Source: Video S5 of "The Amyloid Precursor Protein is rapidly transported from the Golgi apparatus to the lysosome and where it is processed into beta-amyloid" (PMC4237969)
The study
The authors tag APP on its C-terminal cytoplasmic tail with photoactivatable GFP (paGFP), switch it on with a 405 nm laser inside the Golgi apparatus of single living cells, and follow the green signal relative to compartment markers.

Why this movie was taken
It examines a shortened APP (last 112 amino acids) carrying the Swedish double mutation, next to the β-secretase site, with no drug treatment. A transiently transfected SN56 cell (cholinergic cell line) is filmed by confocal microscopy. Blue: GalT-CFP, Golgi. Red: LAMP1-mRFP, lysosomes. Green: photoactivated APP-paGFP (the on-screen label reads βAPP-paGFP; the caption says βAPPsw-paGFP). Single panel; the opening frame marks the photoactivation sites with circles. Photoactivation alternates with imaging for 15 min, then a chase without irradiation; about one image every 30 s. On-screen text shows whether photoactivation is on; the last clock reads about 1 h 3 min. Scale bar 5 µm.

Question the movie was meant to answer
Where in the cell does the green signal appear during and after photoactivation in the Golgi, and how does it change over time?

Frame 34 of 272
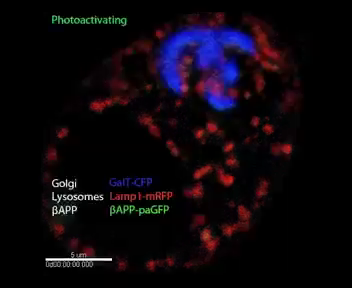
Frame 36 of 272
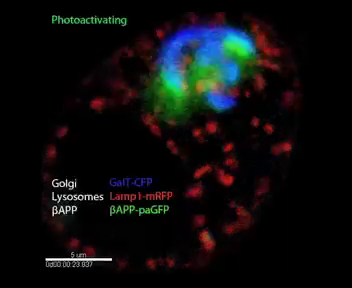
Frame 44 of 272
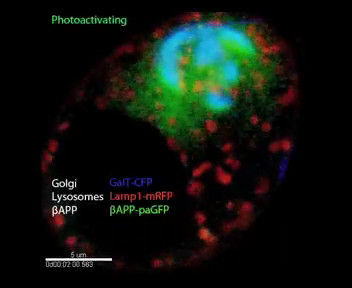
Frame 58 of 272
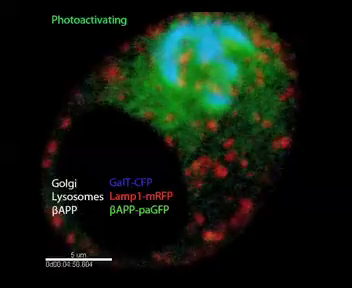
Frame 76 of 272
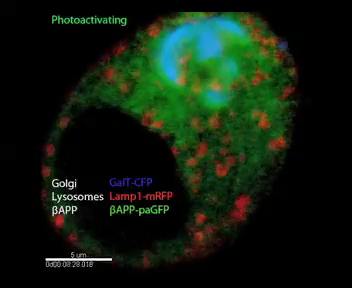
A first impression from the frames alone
Direction-dependent escape of the APP haze: one activation site leaks at once, the other stays confined. Seen: 24 s after activation starts, the site on the arm nearer the nucleus already has a broad APP-paGFP haze spreading into GalT-poor cytoplasm. The site on the opposite arm has an equally bright or brighter patch with a tight edge and almost no haze outside it. By frame 39 the nucleus side has spread further, while cytoplasm beyond the other arm is still dark; it fills around frames 44-55. The notes treat the haze as one radial spread from the Golgi. Inference: the sites may differ in how much APP-containing ER lies in the beam or joins onto it, or the Golgi on the nuclear side may exchange with ER more directly. If the haze is mostly co-activated ER, its early shape maps local ER continuity. Unequal laser dose or cell thickness could give the same result.

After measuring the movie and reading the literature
Uneven green haze; laser spots possibly off target
In one cell the green-tagged APP reaches further beside one laser-activated Golgi spot than beside another for a few minutes, but the earliest green lies almost a micrometre from the drawn targets, so the haze may have started partly outside the Golgi and the difference cannot be read as one Golgi arm leaking more.

Does one Golgi arm release APP more readily than the other? The tests that could answer this (one site at a time, an ER marker, a measured beam position) do not exist in these files, so the cause stays untested.

What is seen, in one untreated cell with two end sites compared: the activated patches are about equally bright and unsaturated, yet at 24 s the GalT-poor cytoplasm within 3 µm gains 57 grey levels on the nuclear side and 25 on the other. The ratio falls from 2.27 to 1.04 by the end of activation. A scan of centres, thresholds and radii kept it above 1 but gave 1.04 to 2.71. Within 1.5 µm of the displaced sites or the peaks it is only 1.04-1.21, so the difference lies in reach, not in immediate leak. The opposite patch is not haze-free either: its inner side resembles the nuclear side, and only its outer edge is tight.

A second fact clouds the first reader's interpretation. The drawn circles lie within GalT, but in this movie 3 of 3 early green peaks sit 11-17 pixels lower, with a best shared shift of 0.83 µm that puts both end sites at about a third of peak GalT. Of five other movies, S11 shows a similar shift robustly; S3 does so only through one bright site; S9 speaks against it with about 0.3 µm; S5 and S10 are unreadable. Fig 2b looks displaced by eye, while the authors offer a nocodazole control as proof of accurate targeting. I therefore infer, at about even odds, that light fell on the Golgi edge and activated neighbouring membrane directly. An early peak is not a beam position.

A simple diffusion model gives 0.67-0.90 from the drawn circles and at most 1.64 from the green peaks, against 2.27 observed. Displacement helps but falls short. The remainder could be ER connectivity, dose or depth.

The haze itself needs minutes to cross the cell, and the nuclear median stays at zero. That fits membrane-bound APP better than the paper's cytosolic tail, although activation is continuous, the display clips dim signal, and mean nuclear green rises slightly late.

The source paper does not report the direction, and Fig 5 skips the early minutes. The nearest paper I opened, PMC10432226, already shows uneven spread of photoactivated ER membrane protein. What remains is a single-cell example of a known kind, and a caution about targeting.

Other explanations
1. Different local ER continuity, or Golgi-ER exchange, at the two arms (first reader), about 20% as main cause. For: the model shortfall (2.27 vs at most 1.64) and a difference mainly beyond 1.5-2 µm fit unequal spread. Against: no ER marker, one cell, three sites activated together; near the displaced sites haze is nearly equal (1.04-1.21).
2. Unequal dose, or cell geometry and depth, about 25%. For: right sector has about 3.5 µm and top 1.8 µm of cytoplasm against 16 µm; dose unmeasured. Against: patches about equally bright; frame-104 plateau equal around both sites (82 vs 78), and normalising leaves 2.16.
3. Soluble cleaved tail-GFP (authors' reading of the haze), about 5%. For: diffuse look; mean nuclear green 2.7-3.7 at frames 224-272. Against: half-plateau radius 2.5 µm at 24 s, 3.5 at 2 min, 6.5 at 5 min, 10 at 8.5 min; nuclear median 0 throughout, while cytoplasm is 68-75 at frames 104-166. Soluble GFP crosses a cell in seconds and enters nuclei (established knowledge). Caveats: activation is continuous; display clips dim signal; late nuclear rise may be edge movement.
4. Bleed-through, saturation, splice: not the cause (low pre-activation green; no saturation; registration stable).

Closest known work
Nearest opened: PMC10432226 (keyword passages). Photoactivated calnexin-paGFP in COS7 ER spreads nonuniformly into neighbouring regions (nine cells), explained by ER connectivity. Same: locally activated membrane protein spreading unevenly. Differs: ER marker, one defined zone, simulations; not APP or Golgi. What is left as new is only an APP-paGFP, Golgi-edge example in one cell, plus the possible targeting offset.
PMC5077117 (keyword passages): same group and protocol; says ROIs stayed on the Golgi and accidental irradiation was excluded by nocodazole; no offset measured in the passages read.
PMC4237969 (source): haze reported, direction not.
Not opened, abstracts only: PMC9304784, PMC5731665. Searches on laser or ROI offset found nothing on point; the JoVE protocol was not found.

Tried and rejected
Profile rows of a check discarded (masks included legend text and background); redone in checks. Plateau normalisation did not remove the asymmetry. Diffusion model did not reproduce it from any source position. Robustness scan kept the sign but showed size depends on radius and centre. Leave-one-out weakened S3 as support. S5 (4-6 grey levels) and S10 (lysosome peaks) not usable for the offset.

